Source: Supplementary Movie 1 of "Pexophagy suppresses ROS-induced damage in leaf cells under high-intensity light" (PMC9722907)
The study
The authors compare leaf mesophyll cells of wild-type Arabidopsis thaliana and autophagy-deficient (atg) mutants under different light intensities, using fluorescent markers to ask how autophagy acts on peroxisomes in photosynthesising leaves.

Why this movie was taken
It is the wild-type reference for matching movies of the atg2 and atg7 mutants. The wild type here is the line expressing GFP-PTS1, a GFP carrying a peroxisomal targeting signal. Green is GFP-PTS1, marking peroxisomes; magenta is chlorophyll autofluorescence, marking chloroplasts. The cells were adapted to normal-intensity white light (100 μmol m−2 s−1), with no other treatment stated. It is a single-panel confocal time-lapse, one frame every 5 s; the printed clock (min:s) runs from 00:00 to 04:05. Playback is 5 frames per second. Scale bar 10 µm.

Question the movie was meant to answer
How are peroxisomes distributed in wild-type leaf mesophyll cells in the light, and how do they behave over a few minutes, alone and relative to the chloroplasts?

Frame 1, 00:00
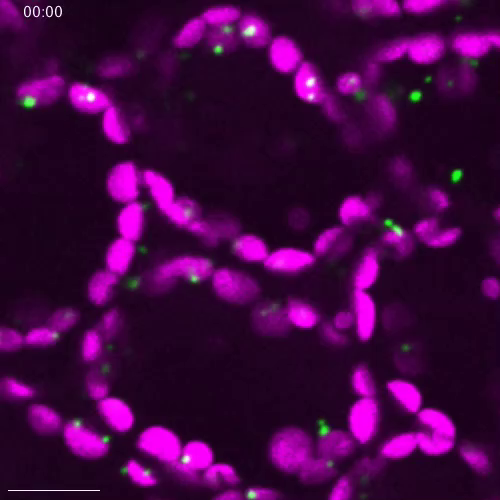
These are leaf mesophyll cells, each mostly filled by a large central vacuole that presses the cytoplasm into a thin layer against the wall. The chloroplasts lie in that layer, so their chlorophyll traces rings around dark vacuolar interiors. GFP-PTS1 is imported into the peroxisome matrix and marks these organelles as small puncta.

In the light, the two organelles share photorespiration: chloroplasts release glycolate, and peroxisomes oxidise it, producing hydrogen peroxide that catalase breaks down. Mitochondria, unlabelled here, carry out the next step. Other work shows that plant peroxisomes travel along actin by myosin, that light strengthens their contact with chloroplasts, and that autophagy can deliver damaged peroxisomes to the vacuole. With autophagy intact, this wild type gives the baseline of peroxisome number, grouping and movement for comparison with atg mutants.

At the start, peroxisomes are sparse and mostly single. Many sit against chloroplasts or overlap them, as expected for photorespiratory partners, although overlap could also mean one lies above or below the other within the optical section. A few form pairs or small groups, as beside the chloroplasts at the lower edge of the central cell, and some have no chloroplast beside them in this plane. Whether they are tethered or travelling cannot be judged from one frame.

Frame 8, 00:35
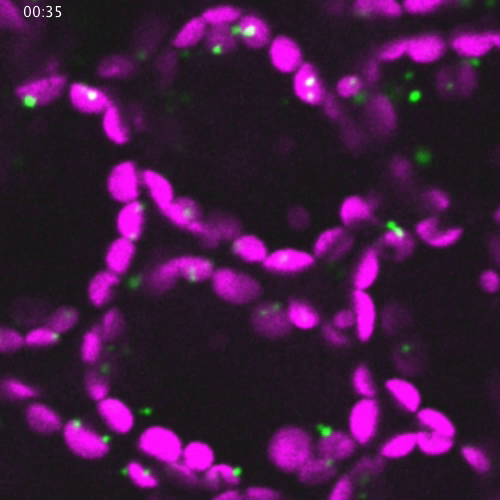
Two behaviours now separate: most peroxisomes stay anchored while a few travel. In the lower cell, the peroxisome that overlapped a chloroplast at the start slides along the neighbouring chloroplasts, about 6 µm in 35 s, fastest in the first 10 s. The chloroplasts hold their places, so this is not drift of the whole cytoplasm. An uneven run along the cytoplasmic layer fits myosin pulling on actin, though streaming could also carry it. It also shows that overlap at one moment need not mean lasting attachment. A second peroxisome in that cell makes the same point: it comes into view over a chloroplast at the left by 00:15, reaches its edge by 00:25 and is clear of it at 00:30.

The bright isolated peroxisome in the right-hand cell only wanders for 25 s, then moves off, some 2.5 µm in the last 5 s, and dims, probably because it left the focal plane rather than being degraded.

Many others barely shift, including those on the upper chloroplasts and the short chain on the right, as expected if they are tethered. One bright peroxisome with no chloroplast beside it in this plane also stays put, so chloroplast contact may not be the only anchor.

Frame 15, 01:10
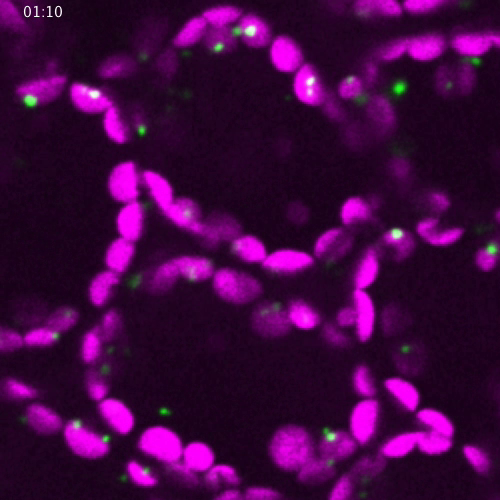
Anchoring now looks like a state that peroxisomes enter and leave. The bright one in the right-hand cell that I offered as anchored without a chloroplast stays still until 00:50, then shifts roughly 2 µm, meets a dimmer neighbour at 01:00 and is no longer separable from it by 01:05. In the upper-left region the reverse happens: a peroxisome runs up past two chloroplasts, about 7 µm between 00:40 and 00:55, and by 01:05 has stopped beside another.

At the far right, a peroxisome enters at 00:45, meets a chloroplast by 00:50 and slides past it, staying in contact to 01:10. That chloroplast was already creeping the same way, so shared actin tracks or local streaming could move both. Contact evidently permits sliding, though tethering isn't shown.

The short chain compacts into one spot on its chloroplast between 00:50 and 01:10, perhaps an elongated peroxisome retracting, or neighbours turning end-on; fusion can't be inferred.

The runner in the lower cell leaves its chloroplast row, crosses to the next chloroplast by 00:45 and travels out of the field after 00:50. The dimmed one blurs and fades further, as when an organelle leaves the focal plane. Most chloroplast-associated peroxisomes still hold position.

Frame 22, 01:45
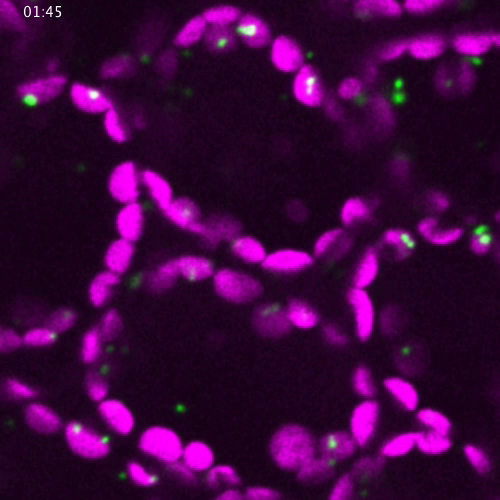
Peroxisomes gather and separate within seconds, so a group at one moment need not be a fixed aggregate. On the right, the compacted spot reopens by 01:30 into at least two linked spots and shifts along its chloroplast. This argues against a completed fusion and favours reorientation or stretching.

The isolated bright peroxisome in the right-hand cell, single in outline since 01:05, shows a second lobe at 01:40 and two separate spots by 01:45. The dimmer neighbour it met earlier may simply be coming apart from it again, which would make their meeting contact without fusion. The local signal also rises by about a third, so a peroxisome may have arrived or risen into focus: a small one leaves a chloroplast 5 µm away at 01:30, but its path is then lost.

At the far right, the chloroplast and its peroxisome shift together, and a second peroxisome joins them by 01:35. Shared movement after the earlier sliding fits adhesion, but a common pull or flow would look similar.

In the upper-left cell, the peroxisome that had stopped beside a chloroplast holds still until 01:20, then runs along the cytoplasm, briefly paired with another at 01:30, and is lost from its path by 01:45, again suggesting pause and release. Most others stay put.

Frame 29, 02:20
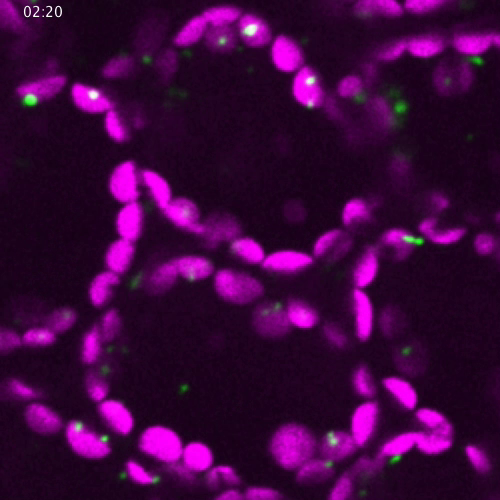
Chloroplast contact proves reversible. At the far right, the two peroxisomes I suggested might adhere to their chloroplast draw together at 01:50, lie at its edge by 01:55 and are gone by 02:05, while the chloroplast stays behind. Any adhesion was brief or weak, and their loss fits transport or a change of focal plane better than breakdown. On a chloroplast bordering the upper cell, paired peroxisomes instead separate along its surface by 02:10. On the lower right, a peroxisome reaches a chloroplast's side by 02:15 and stops.

The linked spots on the right stretch out from 02:00, one end staying on their chloroplast and the other reaching toward the next. They hold this pose to 02:20, as if anchored at one end and pulled along actin at the other, although an elongated peroxisome and a short row look alike here.

In the right-hand cell, the pair closes into one mass by 01:50 that brightens to nearly twice its earlier signal at 01:55, as if another peroxisome had joined or come into focus. By 02:20 the mass has come apart into about three dim, blurred spots, so even the largest cluster here is loose and short-lived. In the upper-left region, a peroxisome runs past two chloroplasts, about 7 µm between 01:50 and 02:10. Most others stay anchored.

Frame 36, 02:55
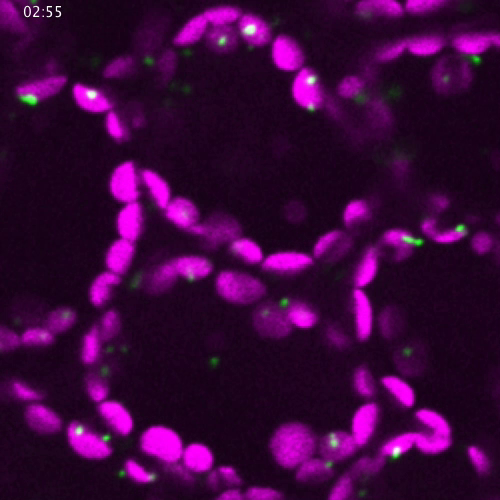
Peroxisomes keep exchanging chloroplast partners. On the right, one appears at the end of a curved chloroplast by 02:50 and stays, while the linked spots next door hold their stretched pose. On the lower right, the peroxisome that had stopped beside a chloroplast moves onto it by 02:45. In the central lower cell, one of two peroxisomes on a chloroplast edges only about 0.6 µm toward its junction with the next chloroplast by 02:40 and sharpens, which fits a small slide combined with a rise into focus.

The peroxisome that left a chloroplast of this cell at 00:30, and now appears over its vacuole, creeps until 02:45, then covers about 3 µm in 10 s. Having started beside a chloroplast, it is more likely in a thin cytoplasmic strand or the cortical layer than loose in the vacuole, and the change of pace fits motor transport or streaming, though neither path is visible.

In the right-hand cell, the mass that came apart sends one blurred peroxisome along the cytoplasm, about 4 µm between 02:30 and 02:45, to the next chloroplast, where it fades into defocus; a dim one stays behind. At far left, a round peroxisome mass flattens along its chloroplast by 02:40, which may widen their contact, but neighbours sliding apart would look alike. Most others remain anchored.

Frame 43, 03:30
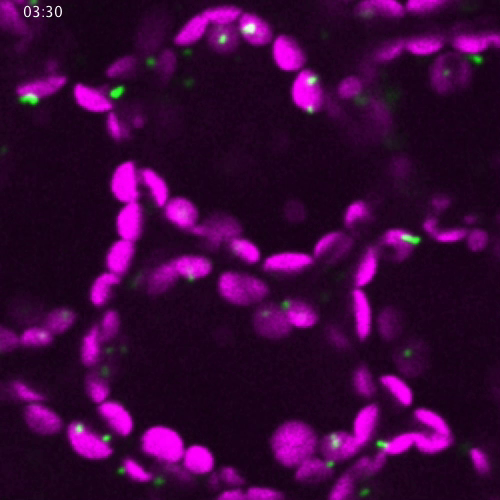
Held peroxisomes can still be released, and they move off in short, abrupt steps. In the upper-left region, a bright one that has sat over a chloroplast since the start stays until 03:10, but by 03:20 it is at that chloroplast's end and by 03:30 lies beside it, slightly elongated. On the lower right, the one that arrived about a minute ago holds until 03:10 and by 03:20 has slid to the tip of its chloroplast, where it remains. The chloroplasts barely shift, so this fits a tether giving way to an actomyosin pull. The stretched shapes could reflect that pull, or two peroxisomes side by side.

The peroxisome on the curved chloroplast, which I said had stayed, is gone by 03:15, so that contact was brief. The runner over the central lower cell's vacuole slows at 03:00 to 03:05, then turns and dashes, some 4.5 µm in the 5 s to 03:15, to the chloroplasts on the far side. It dims as it passes them and is probably the faint peroxisome that continues beyond them by 03:30. Its arrival among chloroplasts, after starting from one, makes a cytoplasmic path much likelier than the vacuole. Pause, turn and dash fit switching between actin tracks, although streaming could do the same.

Most others, including the stretched linked spots on the right, remain anchored.

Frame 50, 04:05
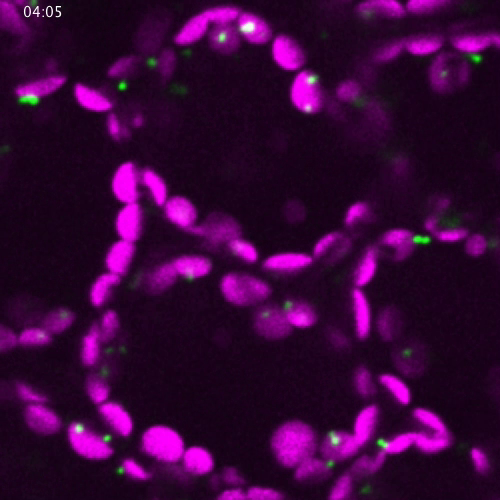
Even the most persistent stretched contact yields. The linked spots on the right, which I described as anchored at one end, extend away from their chloroplast by 03:50, lengthening from about 1.8 to 2.3 µm. The trailing end then follows by about 1.2 µm, and by 04:05 two lobes lie off the chloroplast, the rear one just at its edge, so release may not be complete. Leading end first, trailing end later fits an actomyosin pull against a yielding tether. The two lobes favour adjoining peroxisomes, though one constricted organelle is possible.

In the upper-left region, the recently released peroxisome compacts by 04:00, then steps further from its chloroplast by 04:05. Its elongation was therefore transient, from strain or a turning neighbour. Beside the chloroplasts between the lower central and right-hand cells, the faint peroxisome, probably the former runner, reaches one by 03:40, then backs away along much the same line and fades. A reversal on one line suggests a change of motor or track, though local streaming can also turn back.

Most others hold position. Across the movie, wild-type peroxisomes stay sparse, in small, changeable groups, mostly against chloroplasts. No degradation is visible, so autophagy's contribution must be judged against the mutants.

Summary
In these light-adapted mesophyll cells, the vacuole confines chloroplasts and peroxisomes to a thin cytoplasmic layer. Peroxisomes importing GFP-PTS1 are sparse, and about 30 of 41 brighter ones lie on or within 0.5 µm of a chloroplast at the start, where photorespiration would favour close exchange. Over any half minute most hold position, but over the whole movie only about half stay within 1 µm; the rest creep a few micrometres, travel or are lost from view. One slides about 6 µm past several chloroplasts by 00:35, then leaves the field. Another runs in, rests from 01:05 to 01:20 and runs off. At the far right, two accompany a chloroplast, then leave by 02:05. In the right-hand cell, a cluster gathers by 01:55 and has come apart by 02:20. One held since the start is released by 03:20, and a linked pair stretches from 02:00, then slides to its chloroplast's edge by 04:05. Chloroplasts themselves only creep or turn slightly. Short runs, pauses and reversals fit reversible tethering competing with actomyosin transport and streaming, as known from other plant cells, but no tether, actin or motor is labelled here. Several peroxisomes vanish, most simply by leaving focus or the field, and none is seen being degraded.

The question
The movie answers this partly. Within this optical plane, distribution is clear: 00:00, 02:20 and 04:05 all show scattered single peroxisomes, pairs and small groups, mostly on or beside chloroplasts, with a minority away from them. Behaviour is also visible: many stay with the same chloroplast, as do the two on the lower-left one throughout, while others slide, change partners or leave (01:10, 02:55, 04:05). Overlap in one plane cannot prove membrane contact, and losses from focus prevent reliable counts or residence times. This field alone cannot show autophagy's role. In the matching atg2 movie, by contrast, large dense clusters sit between chloroplasts from start to end, whereas the largest cluster here comes apart in about half a minute; cause cannot be read from one field of each.

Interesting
Two neighbouring peroxisomes on an upper-cell chloroplast separate to opposite ends by 02:20 and remain there at 04:05. Chloroplast surfaces may offer preferred docking sites. Confidence is low from one case; volumetric tracking with a chloroplast-envelope marker would test it.

The linked spots on the right reorganise from compact (01:10) to stretched (02:20), then slide off leading end first (04:05). A yielding tether under pull is plausible, with moderate confidence in the sequence and low confidence in the force. Super-resolution imaging would separate one organelle from two, and laser tweezers or actin and myosin inhibition would test the mechanics.

One peroxisome leaves a chloroplast of the central lower cell at 00:30, crosses the apparent vacuolar interior, about 8 µm between 01:10 and 02:55, dashes to chloroplasts on the far side at 03:15 and is probably the faint one that reaches another chloroplast at 03:40 and turns back. Starting and ending among chloroplasts makes a cytoplasmic strand or the cortical layer much likelier than the vacuole lumen. Confidence is moderate, because the last links are faint. Tonoplast and actin markers would settle the path, and ATG8 labelling with concanamycin A would exclude autophagic delivery.

